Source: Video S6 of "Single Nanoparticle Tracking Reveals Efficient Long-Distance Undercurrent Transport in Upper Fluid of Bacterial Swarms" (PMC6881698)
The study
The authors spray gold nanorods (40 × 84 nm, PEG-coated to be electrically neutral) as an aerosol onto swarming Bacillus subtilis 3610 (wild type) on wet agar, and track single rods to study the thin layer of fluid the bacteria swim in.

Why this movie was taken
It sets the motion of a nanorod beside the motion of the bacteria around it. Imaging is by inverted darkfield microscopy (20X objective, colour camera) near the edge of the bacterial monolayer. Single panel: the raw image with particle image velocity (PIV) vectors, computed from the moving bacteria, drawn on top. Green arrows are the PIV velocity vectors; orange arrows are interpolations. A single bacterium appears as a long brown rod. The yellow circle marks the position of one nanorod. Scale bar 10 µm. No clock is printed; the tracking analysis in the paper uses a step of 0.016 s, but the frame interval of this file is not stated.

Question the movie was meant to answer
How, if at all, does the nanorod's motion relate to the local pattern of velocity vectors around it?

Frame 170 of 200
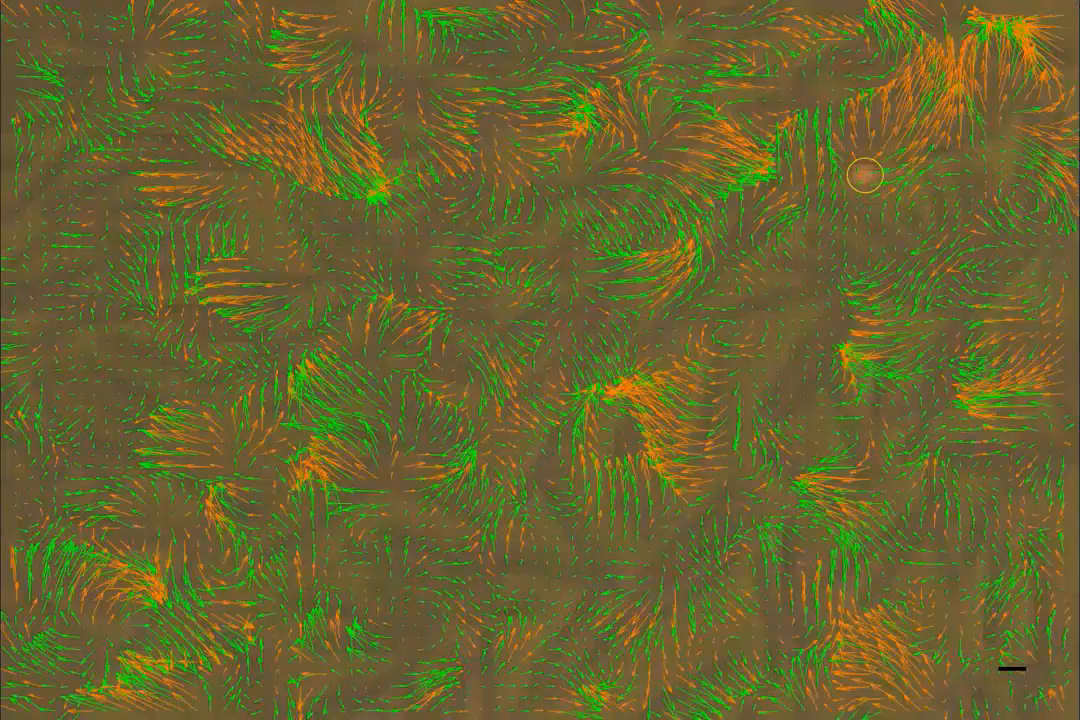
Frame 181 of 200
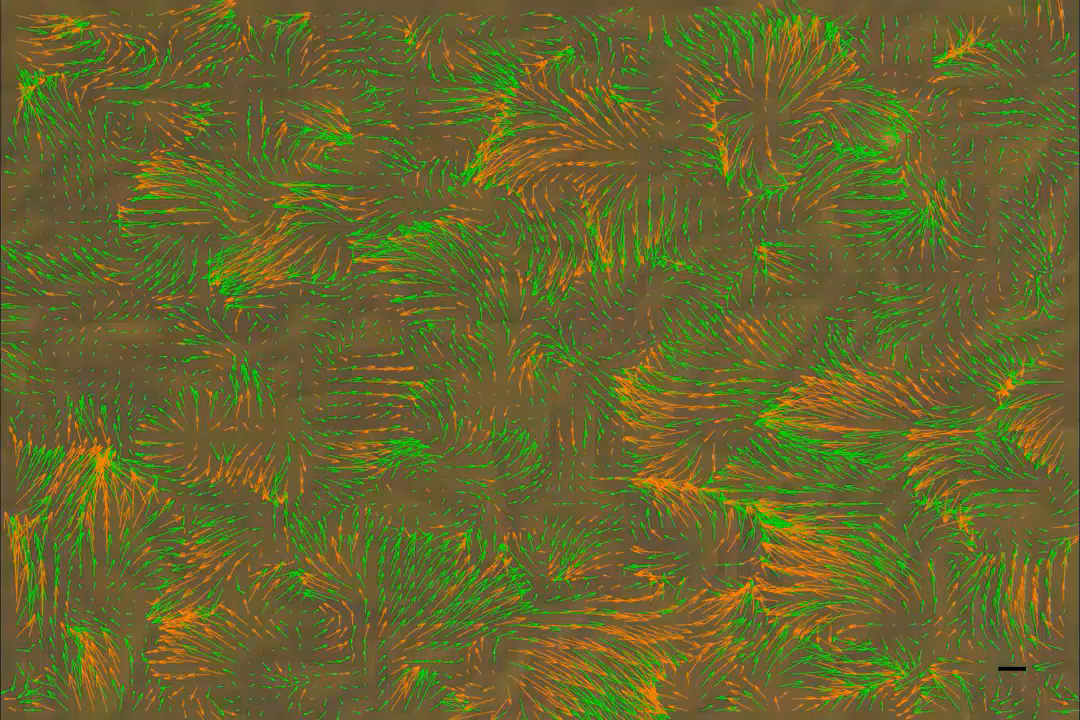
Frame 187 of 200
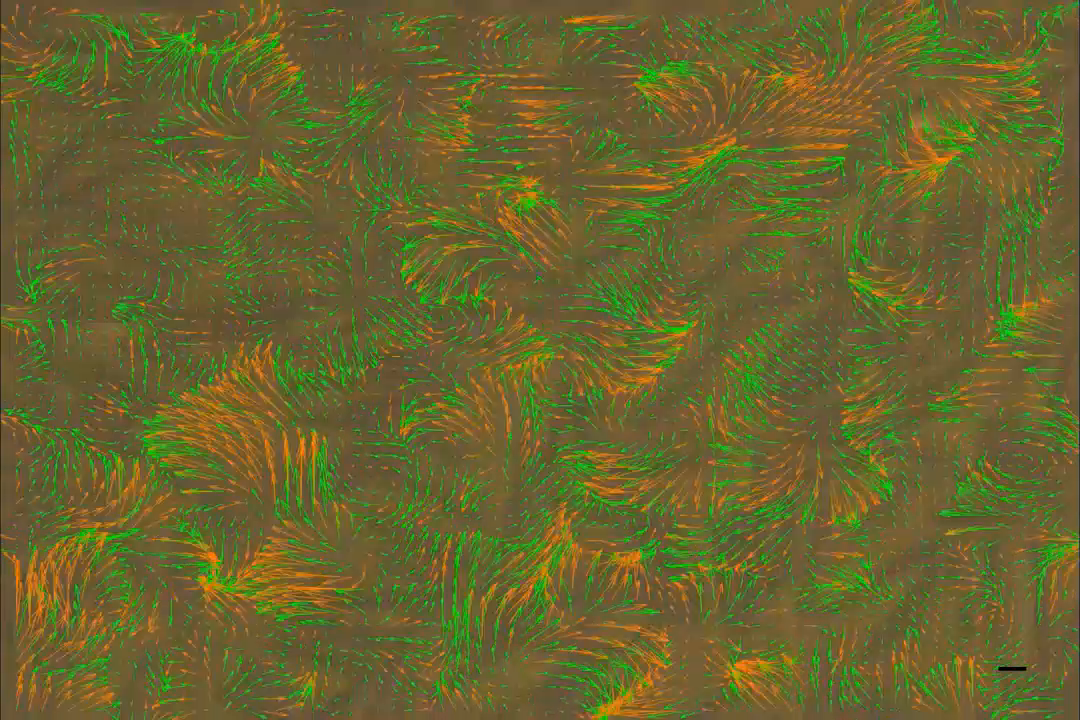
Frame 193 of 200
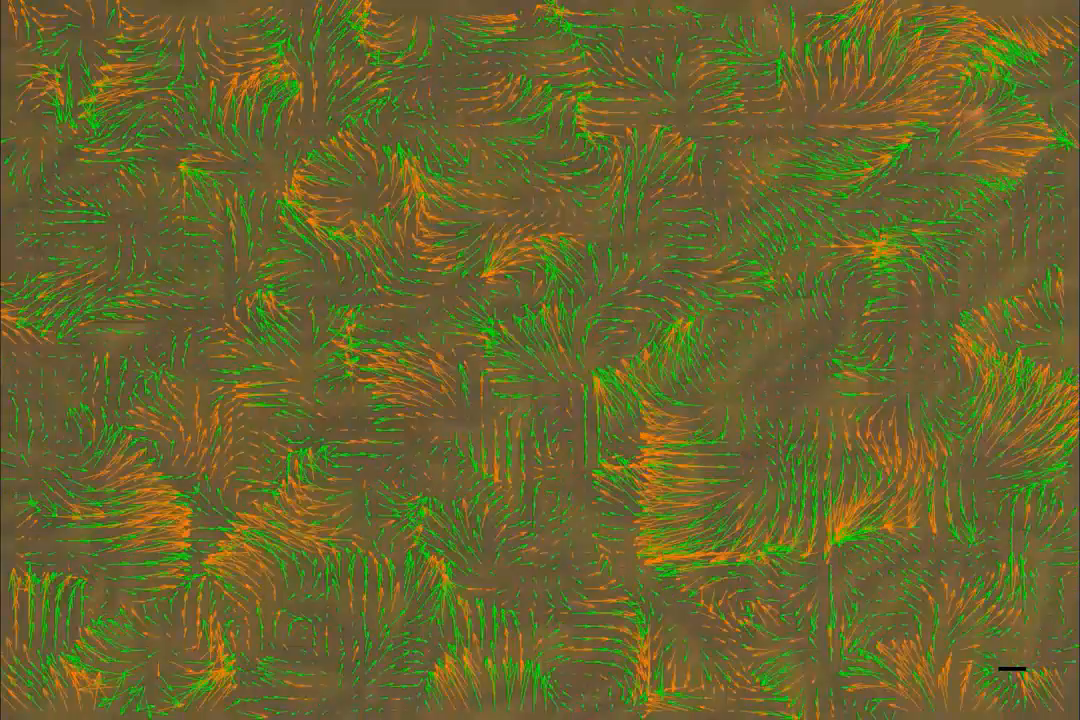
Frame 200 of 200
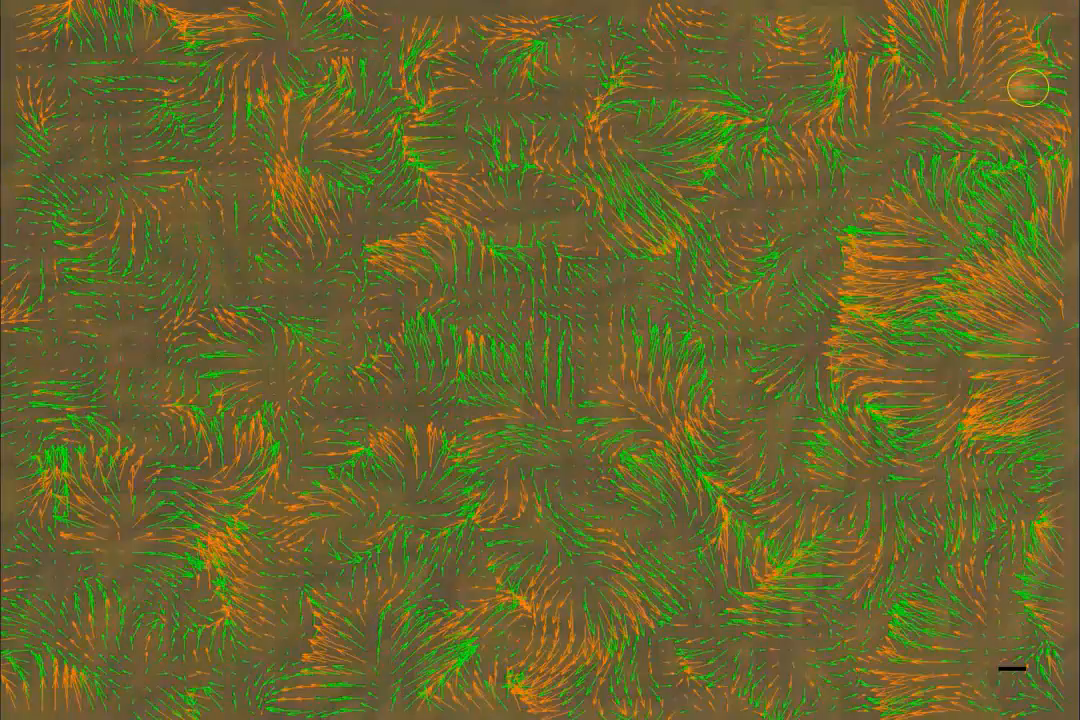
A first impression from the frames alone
The nanorod advances across the motion of the cells beside it. Frames: the notes record long nearby vectors running well across the rod heading, yet the rod speeds up and keeps moving; its heading later swings partly toward them. Inference: long but crossing vectors are more informative than a mismatch in a weak zone, because a rod in the cell plane should be swept along. The rod may have risen into fluid that averages cells over a wider area, or moved in a current that the cells do not share. Contact with a cell or PIV failure could also explain it.

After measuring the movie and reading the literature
Nanorod briefly crosses cell flow, as already reported
A gold nanorod drifting over swarming bacteria heads across the local cell-motion arrows in 8 of 18 late frames, but over the whole movie it mostly follows them, and the paper already says the rods ride about 2 µm above the cells and often cross their paths.

What could not be tested comes first: rod height, PIV with the rod masked, and cells followed by hand beside the rod. Arrows and compression hide the cells, so the cause of the crossing frames is open.

What is seen is one rod in one stretch. Over frames 170-187 it travels 53 px right and 46 px up, and in 8 of 18 frames its heading differs by more than 60° from the mean arrow within 30 px; in 7 of 18 the two agree within 20°. At 180-182, much of the long flow ends beside the rod against a counter-stream and the arrows at the rod nearly cancel. "Long crossing vectors" is therefore only partly right. My arrow reader itself errs by over 30° for 11-30% of synthetic arrows.

The stretch is not exceptional. It ranks at the 18th percentile for agreement within 30 px and the 50th within 75 px, although backward steps are more frequent than usual, 24% against 9%. Over the whole movie the rod follows local arrows: cosine about 0.6, against about zero at the same places 60 or 100 frames later, and 0.22-0.34 after 20 frames.

The raw movie mmc2 gives the same picture. I first reported the opposite, because some tracks sat on the scale bar. Corrected, 25 rod tracks agree with cell flow within 15 px at cosine 0.58 (shifted flow 0.13-0.32), and 65 of 254 steps (26%) are over 60° off, close to this movie's 25%. Agreement falls to 0.28 at 60 px and 0.12 at 120 px, against the idea that rods average a wide area. Rod light leaks into the cell channel, so 0.58 is probably inflated; a ring 25-45 px away gives 0.33, no different from a 10-frame shift (0.31), but above longer shifts.

The arrows also change nearly completely each frame, autocorrelation 0.04-0.09, against 0.58 for mmc2 flow. Noise or sparse sampling could do this; the frame interval is unstated.

The paper already states that rod and cell paths "often cross", shows it in Figure 1C, and places the rods about 2 µm above the cells. It does not, in what I read, give rod-to-vector angles. That leaves numbers as new, not a phenomenon. A separate upper current for a few frames is not excluded (8%).

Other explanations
A. PIV error alone at these frames, cells really moving with the rod (25-35%; overlaps with the best explanation). For: low arrow memory, abrupt convergence points, reader errors. Against: mmc2 shows a similar share of crossing steps without their PIV. Untested in this movie.
B. Rod responds to a wider-area average (reader's idea; about 7%). For: only in the window, 0.65 at 75 px against 0.43 at 30 px. Against: whole movie 0.66 at 30 px, 0.57 at 75 px; mmc2 falls from 0.58 (15 px) to 0.28 (60) to 0.12 (120 px, interval includes no gain).
C. Separate current not shared by cells for a few frames (about 10%). For: more backward steps than usual. Against: rod runs with the stream by 185 (4°). Not excluded.
D. Contact with a cell (below 10%). Untested: no cell can be followed under the arrows. The paper argues against contact.
E. PIV or flow contaminated by the rod. It raises agreement and cannot make crossing. It probably does inflate mmc2 values; rings without the rod still agree.
Rod speed rises weakly with local arrow size (Spearman 0.17 at lag 0, 0.21 at lag +1), which favours local carriage.

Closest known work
Nearest: PMC6881698, the source (opened in passages): same rods, states that rods cross cell paths above the cells and are advected by local swirls. Left as new: only numbers (8 of 18 frames here; 65 of 254 steps in mmc2), not a new phenomenon. 
PMC4613199 (opened in passages): beads on the surface of a B. subtilis swarm, moved by surfactant film flow and mapped by PIV of beads; in those passages no bead-against-cell angle. It summarises Zhang et al. 2004 (stationary E. coli swarm surface) and Be'er and Harshey 2011 (superdiffusive MgO on B. subtilis), which I did not open. 
PMC4598630 (not opened): swarm cells do Lévy walks. PMC9145994 (not opened): superdiffusive tracers in bacterial turbulence.

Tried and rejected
My first report was wrong on mmc2. It gave 43% of steps off by over 60° and cosine 0.26; a picture check showed that part of those tracks sat on the scale bar. With bar and edges excluded, the 16 sampled tracks look like rods, and the result is 26% and 0.58. The claims "rods only weakly tied to cells" and "crossing commoner than in this movie" are withdrawn.
First rod score failed; ring detection gave no output; first arrow reader replaced. A time-shift null that moved rod-centred vectors gave 0.45 and misled, since they share the rod's heading; replaced by same-place nulls. First mmc2 run returned nothing. Frames 1-17 and 26-33 excluded for a poor track. I read the paper before finishing the measurements, so the explanation was not formed blind.

